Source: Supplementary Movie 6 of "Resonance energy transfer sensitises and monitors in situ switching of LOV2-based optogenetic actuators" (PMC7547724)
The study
The authors fuse different fluorescent proteins to switches built on LOV2, a blue-light-sensing protein domain, and ask whether the choice of tag, and its distance from LOV2, affects how the switch responds to light in living cells.

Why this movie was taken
It is one of six example movies, one per construct. Cultured rat hippocampal neurons were infected with an AAV carrying mScarlet-spacer-optoNES under the neuron-specific synapsin promoter. The protein is the red fluorescent protein mScarlet, a 24-residue spacer made of three nuclear localisation signals, then LOV2 with a light-regulated nuclear export sequence. The spacer increases the distance between mScarlet and LOV2. Brightness, shown in grey in a single panel, should report where the fusion protein is. The cells are exposed to blue light at one fixed dose. Wide-field imaging, 40x air objective; pixels about 0.30 µm if the movie was not rescaled. There are 40 frames; no clock or scale bar is printed in the frames seen, and the frame interval and exact light timing are not known here.

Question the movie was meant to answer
Does the distribution of the fusion protein within the neurons change during blue-light exposure, and if so how, and is it similar in all cells?

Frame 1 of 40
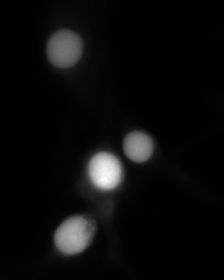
These hippocampal neurons express a fusion protein whose location depends on the balance between two transport routes through the nuclear pores. The three nuclear localisation signals in the spacer should recruit importins, which carry the protein into the nucleus. The export signal is built into the C-terminal Jα helix of LOV2, which in the dark stays docked against the domain and hides it. Blue light makes the LOV2 flavin bond to a cysteine, the helix unfolds, and the exposed signal can bind the exporter CRM1; in darkness the bond decays and the switch resets. The experiment asks whether light tips this balance toward export when mScarlet sits further from LOV2.

Import is winning now, as expected for largely caged LOV2. In all four neurons mScarlet fills a smooth, sharply bounded nucleus, while the cytoplasm is barely detectable: the brightest cell shows only a dim soma and process beneath its nucleus. The nuclei differ in brightness, probably because the cells took up different numbers of AAV genomes, so each cell's nuclear-to-cytoplasmic ratio matters more than its raw intensity. The lowest neuron also has a dimmer, speckled zone beside its nucleus, possibly perinuclear cytoplasm with protein in vesicles or aggregates. Export should dim the nuclei while somata and dendrites brighten; bleaching would dim both.

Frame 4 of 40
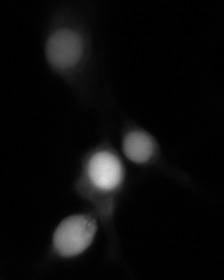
Net export has begun: the fusion protein is leaving all four nuclei for the cytoplasm, so LOV2 in this construct evidently still uncages its export signal under light. Each nucleus dims steadily from frame to frame while its soma brightens. The brightest neuron's cell body and thick process now stand out, and its right-hand neighbour gains a cytoplasmic rim and a faint process. The light reaching the camera from the whole field hardly changes, so the protein is mainly being moved rather than bleached.

The nuclei dim evenly and keep sharp edges, which suggests that the protein mixes quickly inside them. The slow step is then probably either passage through the pores on CRM1 or uncaging of LOV2 at this light dose; even dimming cannot separate the two. The nuclear localisation signals probably keep returning some protein, so what we see is export minus import.

The response differs in degree: the uppermost, dimmest nucleus has lost about a quarter of its signal and the others 11 to 15%, perhaps because low expression places less load on CRM1. In the lowest neuron, the speckled zone now contrasts less with the dimming nucleus, which fits perinuclear cytoplasm.

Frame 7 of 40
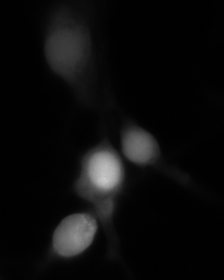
Export is still outpacing import in every neuron, but the cells are now at different stages. The uppermost cell leads: its nucleus has lost more than 40% of its starting signal and its edge softens into a faintly lit, tapering soma, although the nucleus is still one and a half to two times brighter. The right-hand neuron has lost about a quarter, while cytoplasm at both poles and the outgoing process have brightened. The brightest neuron has lost only about a fifth and remains strongly nuclear even as its soma and process gain protein. The even filling of that process suggests that exported protein spreads by diffusion in the cytosol.

A small brighter patch within the brightest nucleus fades in step with the rest. It may be a pool held at a nucleolus by the basic localisation signals, although overlapping cytoplasm could look similar.

The lowest neuron weakens a simple CRM1-load explanation: its nucleus began slightly brighter than the right-hand one, yet it has lost slightly more, close to 30%. Its speckled zone now nearly matches the nucleus, as expected if this zone is cytoplasm receiving the exported protein.

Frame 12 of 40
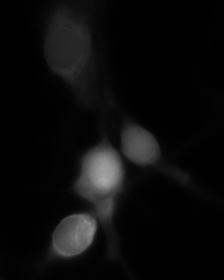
Active export has now carried the fusion protein to or past equal concentrations in two neurons. The uppermost nucleus has just become slightly darker than the soma around it, most clearly beside the pole where the process leaves, and the lowest nucleus is dimmer than the cytoplasm around it. Passive mixing alone would tend only to even out the concentrations, so this reversal supports export through CRM1, known to be powered by the RanGTP gradient, outpacing the import signals.

A bright rim now outlines both nuclei. It is probably a thin cytoplasmic shell seen edge-on, although export complexes held at the nuclear pores could contribute. In the lowest neuron, the speckled zone now clearly outshines the nucleus, which strengthens its reading as cytoplasm. A bright line has also emerged across this nucleus as it empties; it may be a cytoplasm-filled groove in the nuclear envelope.

The right-hand neuron has lost almost 40% of its nuclear signal and its nucleus blends into a filling soma, but the nucleus is still brighter than the cytoplasm at either pole. The brightest is still strongly nuclear despite its filling soma and process. All four cells share a direction but differ in progress, and starting brightness alone does not rank them.

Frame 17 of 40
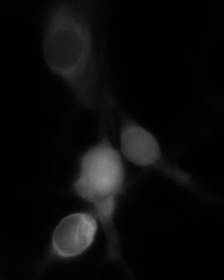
Export is still beating import, and the brightest neuron now sheds more protein than any other cell. Its nucleus loses about 15% of its signal over the interval, the largest absolute drop in the field, while its basal lobe and process base brighten by more than a tenth and the process beyond by nearly a fifth. Exported protein is therefore reaching the soma and the dendrite together, as expected for fast cytosolic diffusion. The nucleus still stands out from the soma, so this cell lags the others. The lag fits a large nuclear pool passing through a limited number of CRM1 molecules and pores, but this remains a guess. The bright nuclear patch fades along with the rest, so any binding there is reversible.

The right-hand nucleus is approaching equality: a thin cytoplasmic rim and a brighter arc at the process base now emerge at its poles, although the nuclear centre is still slightly brighter than they are. The uppermost and lowest nuclei, already at or past reversal, lose about another quarter and a fifth, so they had not reached steady state. In the lowest, the line stays in place and sharpens as the nucleus dims, supporting a cytoplasm-filled envelope fold. Out-of-focus cytoplasm above and below the nuclei makes wide-field imaging understate the exclusion.

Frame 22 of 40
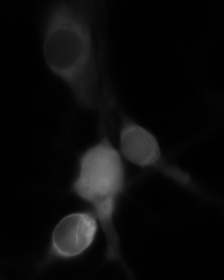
The brightest neuron is bringing its nucleus close to the cytoplasmic concentration, so export is clearly overcoming import even in the slowest cell. Its nucleus loses another 13% and its edge dissolves into the soma, while the basal lobe and process base brighten by about a tenth and the process by slightly more. The loss from the nucleus and the gain in soma and dendrite still run together, which is the signature of transport rather than bleaching. The thinner process looks dimmer partly because wide-field signal adds up through cell depth, so it need not hold a lower concentration. The patch low in the nucleus has faded with it but remains visible; overlapping thick cytoplasm could explain it as well as nucleolar binding.

The right-hand neuron now crosses equality: its nucleus darkens inside a more distinct rim, with a bright cytoplasmic arc at the process base. The uppermost nucleus loses about 15% and the lowest about 7%, both slower than before, suggesting that export and residual import are approaching balance there. The cells thus follow one sequence at different speeds.

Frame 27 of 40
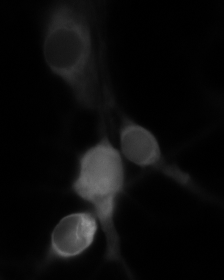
Export still exceeds import in the brightest neuron, but it is slowing as the gradient levels. Its nucleus dims by about another tenth and now matches the surrounding soma so closely that its border can hardly be traced. The lobe and process base hold roughly steady while the process itself still brightens, so protein arriving in the soma is probably spreading onward into the dendrite. This cell has reached about equal concentrations but shows no clear exclusion yet. The patch low in the nucleus is still faintly visible against the paler background, so its nature remains open.

The right-hand neuron empties its nucleus by about another tenth, and the cytoplasmic rim becomes continuous. The uppermost neuron barely changes, consistent with export and import nearing balance.

In the lowest neuron, the bright line bends from nearly straight into a kinked shape over a few frames and stays that way, while the outline of the nucleus keeps its shape. A flexible envelope fold may have shifted, although a small nuclear rotation or focus change could contribute. The rim and the speckled cytoplasm of this cell hold nearly steady and its nucleus dims only slightly, so it too is close to balance.

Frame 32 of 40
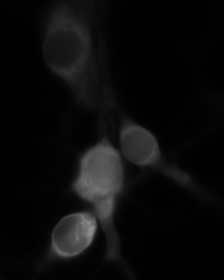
The brightest neuron has now crossed over as well, so export has pushed all four cells past equal concentrations. Its nucleus loses about 9% more and reappears as a faintly dimmer oval, outlined by a thin cytoplasmic cap at its apex and a brighter basal lobe. The lobe, process base and process each gain a few percent over the same interval, so protein is still moving out rather than merely bleaching, and it now moves against the gradient, as expected for CRM1. The former bright patch low in this nucleus now merges with the basal lobe, which makes overlapping cytoplasm a simpler reading than nucleolar binding.

The right-hand nucleus loses about 7% while its rim holds or gains slightly, so this cell is also still exporting. The uppermost hardly changes, consistent with export and residual import in balance. In the lowest neuron, nucleus, rim and speckled cytoplasm all hold nearly steady, so it has reached a similar balance. Its bright line has lost part of its kink but keeps a small bend at its inner end, which again fits a flexible envelope fold or a small focus shift.

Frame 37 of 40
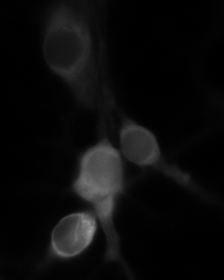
Export still slightly outpaces import in the brightest neuron and, more weakly, in its right-hand neighbour, while the other two cells are close to a steady distribution. In the brightest neuron the nucleus loses about 7% while the basal lobe, process base and process still gain a few percent, so the nucleus now reads as a distinct oval inside a cytoplasmic rim. Bleaching would dim both compartments, so this opposite movement supports continued export. Exclusion stays mild here, though cytoplasm above and below the nucleus adds out-of-focus light.

The right-hand nucleus loses about 4% inside a steady rim. The uppermost nucleus and cytoplasm hardly change. The lowest nucleus is steady too, while its speckled cytoplasm dims by about 4%, perhaps through spread into neurites, a small focus change or slight bleaching. A plateau with protein still inside the nucleus would fit continued import by the localisation signals balancing CRM1 export, but wide-field haze prevents measuring the residual pool. No nucleus refills, so there is no sign of LOV2 returning to its caged state. In the lowest neuron the bright line keeps a gentle curve, as a persisting envelope fold would.

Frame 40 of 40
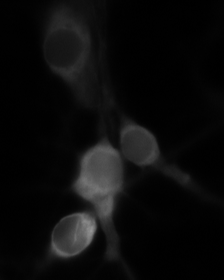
The redistribution is nearly complete. The initially brightest neuron still loses 2 to 3% of its nuclear signal while its soma and process hold steady, so its apical rim and basal lobe stand out slightly more; the right-hand nucleus falls by about as little. In the uppermost neuron nothing changes, and in the lowest the nucleus and speckled cytoplasm are almost constant, as expected if CRM1 export and importin-driven return are nearly balanced. The lowest neuron's line persists with only a small shape change.

Over the whole movie, all four neurons shift the fusion protein from mainly nuclear to more cytoplasmic than nuclear, so the direction is shared. The nuclei lose roughly two thirds to four fifths of their signal, with half-times of about 5 frames in the uppermost cell, 6 in the lowest, 9 in the right-hand and 12 in the initially brightest. Light from the whole field falls by only about 4%, so bleaching plays a small part. Expression level, CRM1 capacity, light-driven uncaging and cell geometry could all contribute to the spread. Without a dark phase or the other constructs, this movie cannot show reversibility or isolate the spacer's effect.

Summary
These neurons distribute the fusion protein by balancing importin-driven entry, recruited by the spacer's three localisation signals, against CRM1-driven exit. LOV2's Jα helix is known to hide the export signal in the dark and expose it in blue light. At frame 1 import dominates: all four nuclei are filled and the cytoplasm is barely visible. By frame 4 the nuclei dim while the somata brighten, so net export has begun. By frame 7 the uppermost nucleus has lost over 40% of its signal, and exported protein is filling somata and processes. Around frame 12 the uppermost and lowest nuclei become darker than their cytoplasm. The right-hand neuron crosses between about frames 17 and 22 and the initially brightest between 27 and 32. Nuclear signal falls with half-times of about 5, 6, 9 and 12 frames in the uppermost, lowest, right-hand and brightest cells. From frame 32 to 40 the uppermost and lowest cells are nearly steady, probably because export and residual import balance, while the right-hand and brightest nuclei still empty slowly. The field as a whole loses only about 4% of its light, and the brightest neuron's soma and process gain or hold throughout, so bleaching is minor. Frame interval and light onset are unknown, so frames give order and relative speed, not absolute rates.

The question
Yes: the fusion protein moves from mainly nuclear to more cytoplasmic than nuclear in all four neurons. Frame 1 shows the starting state, frames 4 and 7 the cytoplasmic gain, frame 12 the first reversals, and frames 27 to 32 the last one. The direction is shared but the kinetics and extent are not: half-times differ more than twofold, and the uppermost and lowest neurons end with clear nuclear exclusion, the right-hand one with moderate and the initially brightest with mild exclusion. The movie answers the direction clearly and cell-to-cell similarity only partly, because four cells are few and wide-field haze blurs ratios. It has no identifiable dark control or recovery phase, so on its own it cannot establish light dependence, reversibility or a spacer effect. The authors' file description does call the export blue-light-induced.

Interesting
The neuron with the brightest nucleus exports last. The other three do not rank strictly by brightness, but in three companion movies of other constructs the brightest nucleus is again the slowest to empty (about 2.2 frames against 1.6, 3.1 against 2.0 and 2.2, and 9.0 against 4.7 and 5.4). A large cargo load may saturate CRM1 or the pores; chromatin-anchored light-exposed export signals are known to sequester CRM1 (PMC4748110). Thick cytoplasm above and below the nucleus could mimic part of the lag. My confidence is moderate for the trend and low for the cause. Confocal export rates across many expression levels, with CRM1 overexpression, would test this.

The lowest nucleus is crossed by a bright line that emerges as the nucleus empties and kinks around frames 24 to 27 before partly straightening. It could be a flexible, cytoplasm-filled envelope fold: hippocampal nuclei are known to become infolded under NMDA-receptor calcium control (PMC3403568), and pore-lined, cytoplasm-filled envelope invaginations are described in other cells (PMC6351838). Such a fold would enlarge the surface available for transport. I am moderately sure of a fold and unsure that it moves, since focus or rotation could mimic this. Lamin labelling with confocal stacks would decide.

The lowest neuron's perinuclear zone is speckled before export and remains uneven afterwards. Vesicles could exclude the protein, or lysosomes or aggregates could retain mScarlet. My confidence is low. Lysosomal and Golgi markers, with photobleaching recovery, would separate trapped from mobile protein.

